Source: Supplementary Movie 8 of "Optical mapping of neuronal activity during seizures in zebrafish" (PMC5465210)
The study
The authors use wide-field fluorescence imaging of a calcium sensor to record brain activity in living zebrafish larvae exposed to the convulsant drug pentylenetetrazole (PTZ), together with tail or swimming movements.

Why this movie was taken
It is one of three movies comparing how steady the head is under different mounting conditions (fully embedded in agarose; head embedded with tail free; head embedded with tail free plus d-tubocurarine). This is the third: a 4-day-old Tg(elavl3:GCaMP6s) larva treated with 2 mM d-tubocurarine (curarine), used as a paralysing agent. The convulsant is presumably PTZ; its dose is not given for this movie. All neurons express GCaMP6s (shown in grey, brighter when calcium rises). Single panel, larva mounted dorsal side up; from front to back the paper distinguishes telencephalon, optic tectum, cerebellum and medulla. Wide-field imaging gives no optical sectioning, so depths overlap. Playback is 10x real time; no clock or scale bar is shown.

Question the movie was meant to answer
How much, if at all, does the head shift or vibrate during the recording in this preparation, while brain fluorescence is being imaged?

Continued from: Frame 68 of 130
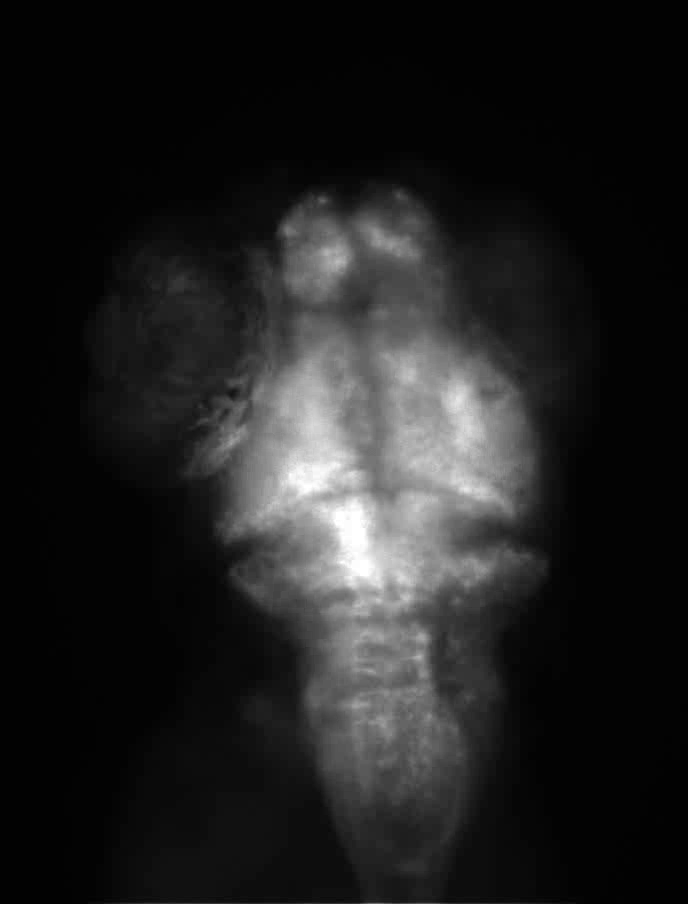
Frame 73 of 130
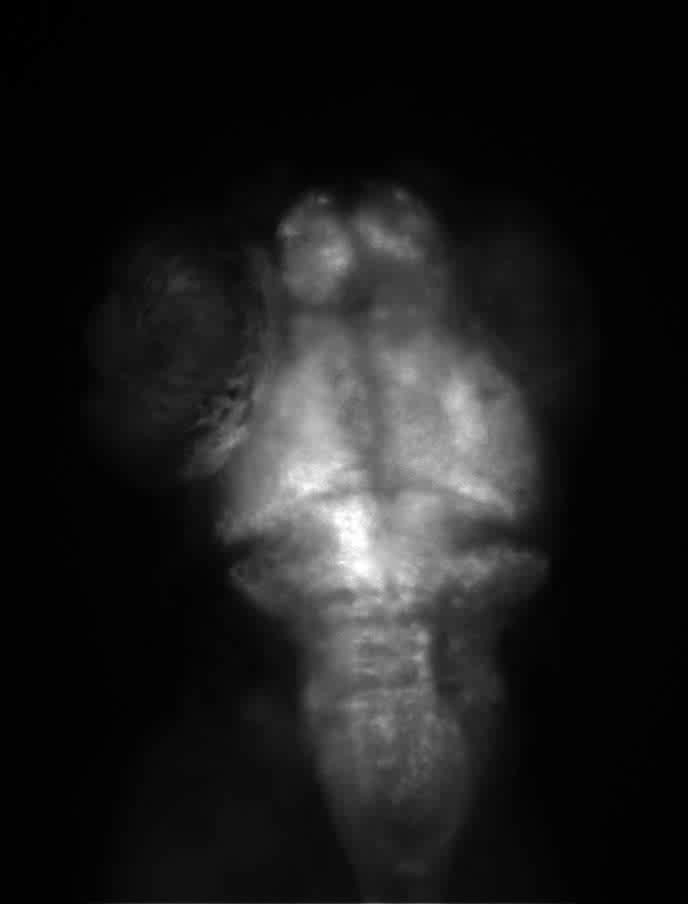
The discharge keeps winding down, and the cerebellum's decline is now plain. The midline strip dims and shows mottled texture as most of its core falls out of the range where display clipping hid it. The cells across the midline, which never clipped, lose about 7% over this interval and had already begun to fall earlier, so the cerebellum is a late but not a separate phase of recovery.

Both tecta fade smoothly, including the lateral band of one and the posterior medial zone of the other. The telencephalic foci lose about 13%, as much as the tecta, and the medulla about 8%. No region re-ignites. Neurons are probably firing much less, with pumps and exchangers removing calcium. Whether residual spiking prolongs the decline cannot be judged without a clock, since GCaMP6s itself decays slowly; bleaching may add a little.

The telencephalic spots, tectal–cerebellar border and medullary cell rows stay in register, so the head remains steady.

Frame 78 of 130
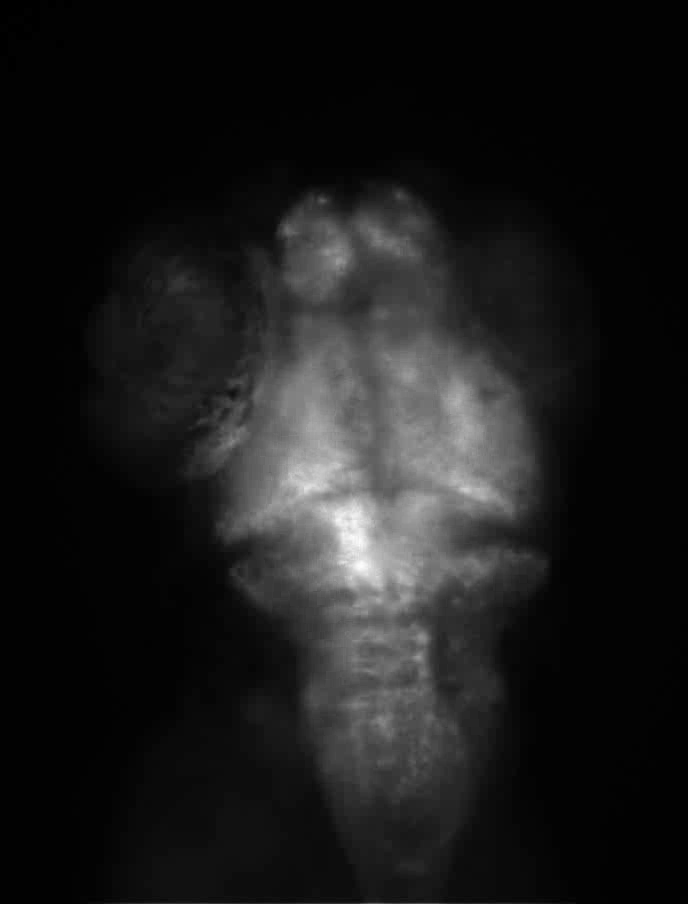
The brain continues its gradual recovery, with neither a new burst nor an abrupt end to the discharge. Calcium falls by roughly a tenth across both tecta, the telencephalic foci and the medullary rows alike, while the midline cerebellar strip loses only about 7% and keeps its brightest signal in the core and posterior end. Measured against the size of each region's rise, the strip still holds about 85% of its signal, the medullary rows and the posterior medial tectum about 70%, and the lateral tecta and telencephalon just under half. Recovery therefore still runs from lateral and forebrain regions toward the midline.

Neurons are probably firing little enough for calcium extrusion to outpace entry, although weak residual spiking could be stretching out the decay in the medial cells. The medulla remains far above its level before the discharge, so its brightness is not just resting sensor. The unequal recovery again argues against bleaching alone.

The telencephalic spots, medullary rows and tectal–cerebellar border stay in register, so the head shows no visible shift during recovery.

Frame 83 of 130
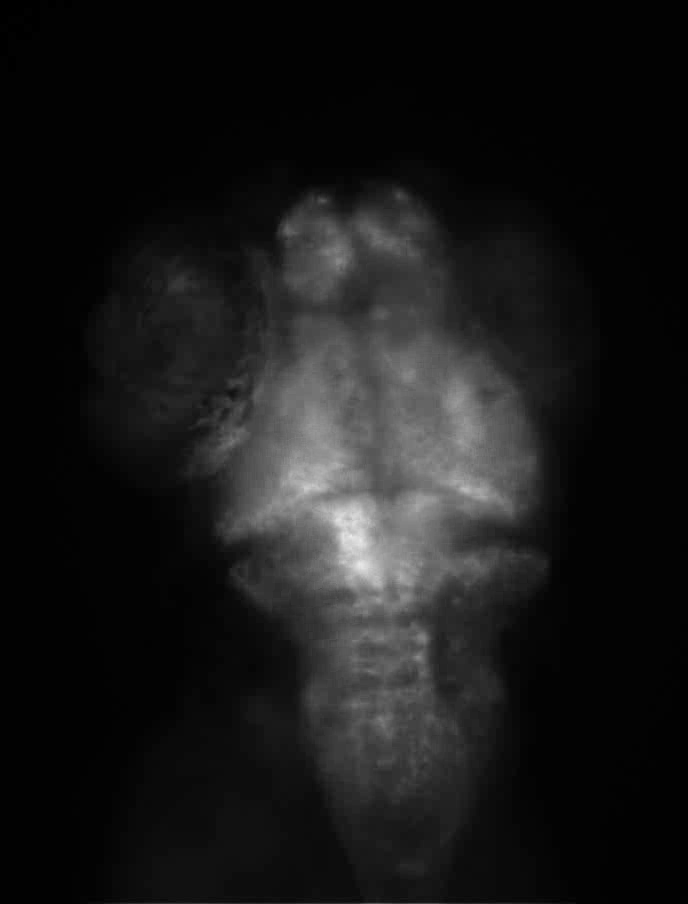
The brain keeps recovering along the same slow course, with no region re-igniting. Calcium falls by about 10 to 13% in most tectal zones, the telencephalic foci and the medullary rows, and by about a tenth in the midline cerebellar strip, which dims along its whole length. The telencephalon now retains about a third of its rise, whereas the medullary rows and the posterior medial tectum keep more than half and the strip about three quarters. None of these regions has yet reached rest.

The fall is smooth and follows the pattern the discharge left behind, which fits calcium being pumped out of previously active neurons rather than new firing; sparse asynchronous spiking would be averaged away in this pooled signal. The medial cells were recruited as strongly as any and peaked last, so a larger calcium load, slower clearance or lingering weak firing could all explain why they lag.

The telencephalic spots, tectal–cerebellar border and medullary rows stay in register, so the head remains steady, although this quiet phase tests the paralysis little.

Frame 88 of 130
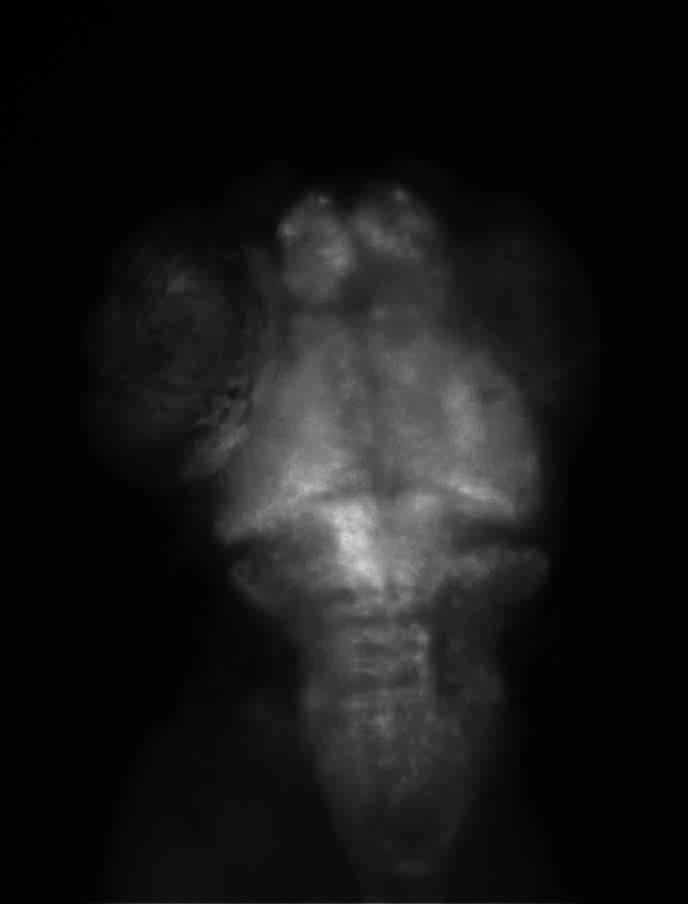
The brain continues its slow return toward rest, with no new burst. Calcium falls by about a tenth in the midline cerebellar strip and the posterior medial tectum, by somewhat more in the middle of the tecta and in the medullary rows, and by about 9% in the telencephalic foci. The strip remains the brightest part of the brain. Its persistence probably combines a larger calcium load during the discharge with slow clearance, though weak residual firing could also keep it bright. Dense expression alone cannot explain it, because the strip was only slightly brighter than the tecta before the discharge.

The medullary rows still carry nearly half of their rise and are fading as fast as the tecta, so calcium leaving recently active cells explains their dimming better than bleaching. The telencephalic foci are closer to rest.

The telencephalic spots, tectal–cerebellar border and medullary rows stay in register, so the head shows no visible drift.

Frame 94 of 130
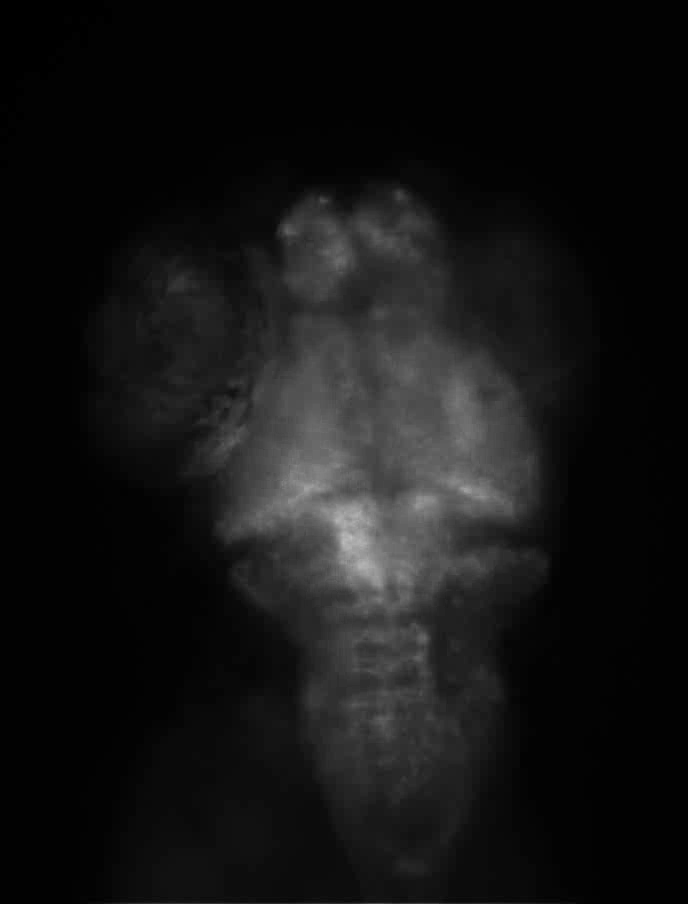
The brain goes on settling, with no new burst and no region recruited. Calcium falls by about 11 to 15% across both tecta, the midline cerebellar strip, the telencephalic foci and the medullary rows. The strip still outshines everything else. A small cell group at the tectal–cerebellar border, just across the midline, dims by only about 6% and so stands out more. It does not brighten, so slow clearance or sustained weak firing is likelier than a fresh burst. Dense expression alone is a poor explanation, because the same place stood out little before the discharge.

The telencephalic foci are nearly back to their level before the discharge, while the medullary rows, about a third of the way up their rise, still have calcium to lose. Inhibition and recovering synapses have probably not yet let excitation build again, even if PTZ is still present.

The telencephalic spots, tectal–cerebellar border and medullary rows stay in register, so the head remains steady.

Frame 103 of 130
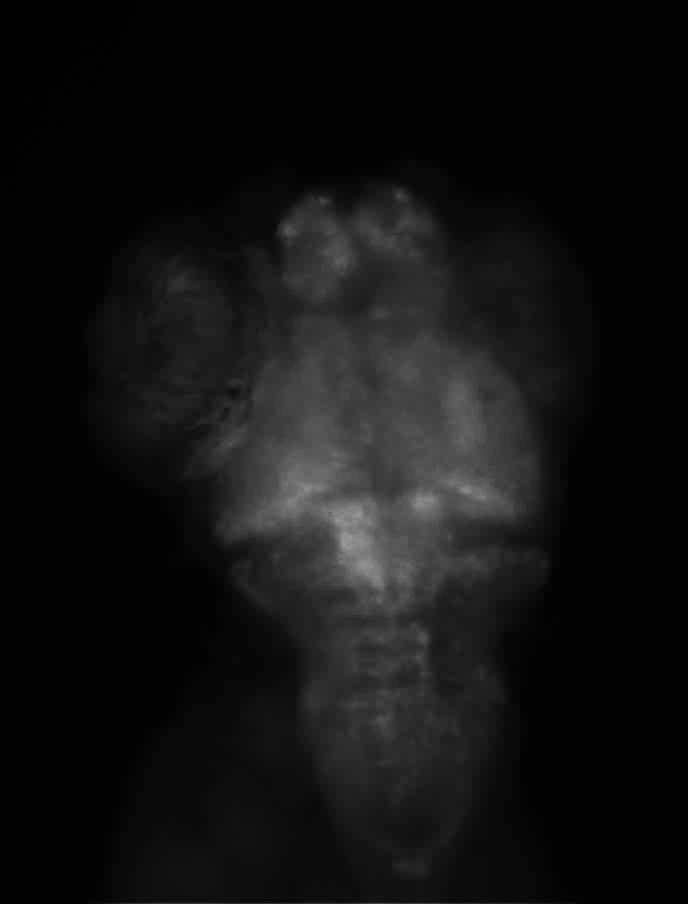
The brain is still recovering from the discharge, with no new burst. Calcium falls smoothly across both tecta and by almost a fifth in the midline cerebellar strip, which now exceeds its surroundings by less. The older lateral band in one tectum fades to a soft trace, while the posterior margins of both tecta keep a thin bright edge. Extrusion and buffering are probably still clearing calcium, with too little synchronous firing to reverse the fall; sparse spiking would go unseen.

The small cell group at the tectal–cerebellar border, across the midline from the strip, loses only about 7% and shows no transient, which again favours slow clearance or sustained weak firing. The telencephalic foci have come back to about their level before the discharge. The medullary rows fall by nearly a fifth, as fast as the strip, so recovery of active cells rather than bleaching dominates there.

The telencephalic spots, tectal–cerebellar border and medullary rows stay in register. The head therefore shows no visible shift, though without a fresh discharge this adds little to the test of paralysis.

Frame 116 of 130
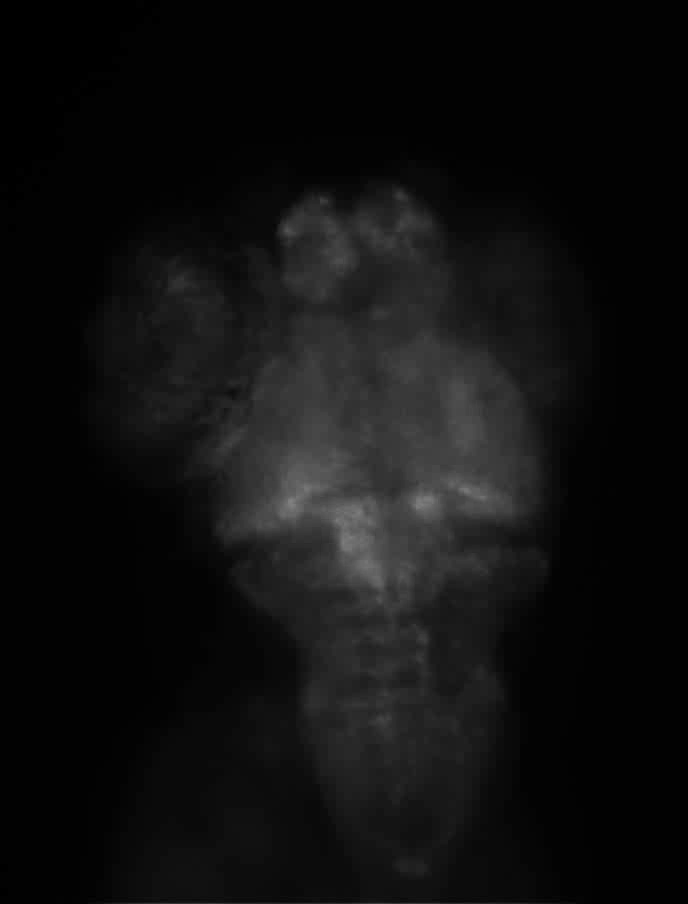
The brain is still settling after the discharge, and the cerebellum is losing its lead as the brightest region. Calcium falls by more than a fifth in the midline strip, which now only matches the slowly fading cell group across the midline, and by nearly a fifth in the medullary rows. Pumps and exchangers are probably still lowering calcium in the cells that fired hardest. The telencephalic foci have slipped about a tenth below their level before the discharge, which could mean quieter forebrain neurons or bleaching.

One small exception appears at the posterior margin of the tectum that ignited at the back: a compact spot emerges partway through this interval and persists. Its own brightness hardly changes while its surroundings lose about 15%, so it is being uncovered rather than igniting. Slow clearance or steady firing of a few neurons could hold it up. It recruits no neighbours, so it does not mark a new discharge.

The telencephalic spots, tectal–cerebellar border and medullary rows stay in register, so the head shows no visible shift.

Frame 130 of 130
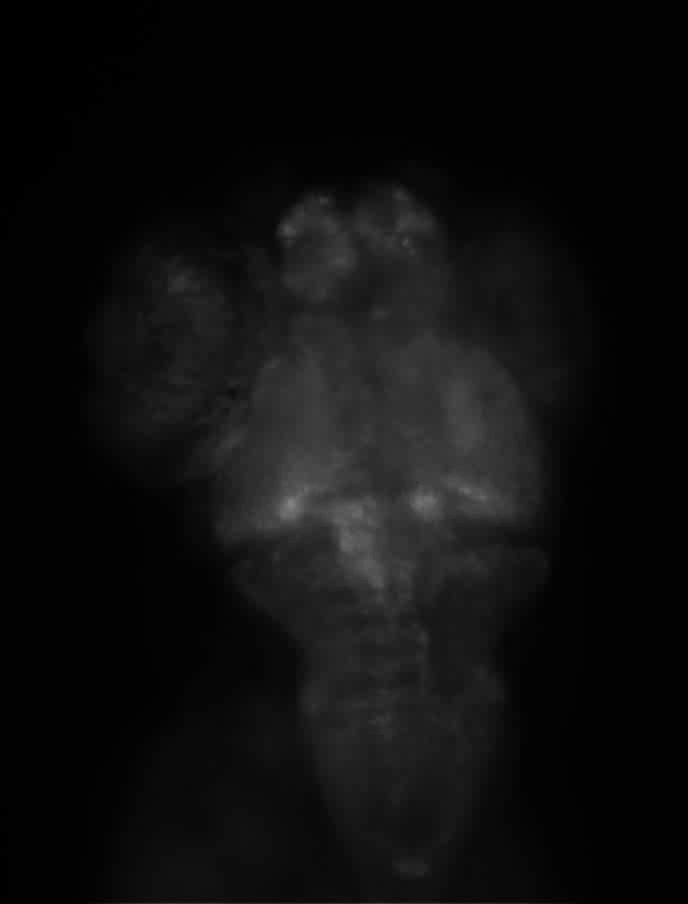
The brain ends the recording still recovering, with no second discharge. Calcium keeps falling in the midline cerebellar strip, by almost a fifth, so it is now dimmer than the cell group across the midline, which loses about a tenth. The compact spot at the posterior margin of the tectum that ignited at the back holds its brightness while its surroundings fade. Both places are nearly twice as bright as in the first frame, so dense labelling alone cannot explain them; slow clearance or steady weak firing is likelier, though a small focus change remains possible. The telencephalic foci end nearly a fifth below their level before the discharge while the eyes are back to theirs, which hints at a quieter forebrain, with bleaching not excluded.

The telencephalic spots, tectal–cerebellar border and medullary rows stay in register to the end. From frame to frame the brain's typical displacement never exceeds about 0.04% of the width across both tecta, through a discharge that reached every major brain division. That fits curarine blocking the muscles, but agarose also held the head, muscle activity was not recorded, and brief vibrations between frames could be missed.

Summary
Neurons report spiking through calcium entry and GCaMP6s brightening. PTZ presumably weakens GABA-A inhibition, so local bursts can recruit connected regions, while curarine should stop motor commands from moving muscle. No clock is shown, so times are frame numbers.

Weak foci came and went in both tecta (frames 2–22). The caudal and lateral medulla then began a small, slow rise (frames 38–41), and at frame 42 one tectum ignited posterolaterally. By frame 43 both tecta, cerebellum and medulla were rising together, and the posterior telencephalon followed from frame 44. The late forebrain matches other PTZ seizures (PMC6707163). The lateral tecta peaked at frames 53–54, the telencephalon near 56, and the medial tectum, midline cerebellum and inner medulla near 61–62, with clipping hiding the cerebellar strip's exact peak. Recovery ran in the same lateral-to-medial order, smoothly to frame 130, with no second discharge. Recurrent excitation probably built the event; exhausted excitation with calcium extrusion probably ended it. Sensor lag hides the spike order, and without an untreated control the discharge cannot be firmly attributed to PTZ.

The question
The head stayed still within what the movie can resolve. The typical displacement between frames never exceeded about 0.04% of the width across both tecta, and no lasting in-plane drift appeared. Frames 42–57 are the strongest test: the discharge was building and every frame carried new image detail, whereas in dim stretches compression could hide tiny shifts. In the companion movies, strong discharges moved the fully embedded larva by up to about 2% of tectal width between frames, and the head-fixed larva with free tail but no curarine by about 0.15%. Head mounting thus appears to remove most of the motion, and curarine the small remainder. This rests on one larva per condition. Movement in depth, vibration faster than the frames, and muscle activity were not measured.

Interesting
The medulla stirred a few frames before the tectum ignited. In the fully embedded larva, the lateral medulla also rose well before the brain-wide surge, alongside tectal activity, but in the free-tail larva's second discharge one tectum led. I am fairly sure of the small early rise here, unsure that it caused the ignition. Faster light-sheet imaging and silencing of either region would test this.

Recovery was ordered from lateral to medial. The order is secure, its cause is not: sustained drive, larger calcium load or slower clearance could each explain the late midline. Hindbrain and cerebellar electrophysiology with an unclipped ratiometric sensor would help.

The resting pattern differed afterwards. The posterior telencephalon and lateral cerebellar patch ended about 30% below frame 1, while compact spots along the posterior tectal margins had nearly doubled. The fully embedded larva also ended with brighter posterior tectal margins and dimmer forebrain and medulla, so this may be a real after-effect of seizures, such as depressed firing in some regions and lingering calcium in others. Bleaching and focus change remain possible. Volumetric imaging with a calcium-insensitive red reference would distinguish them.

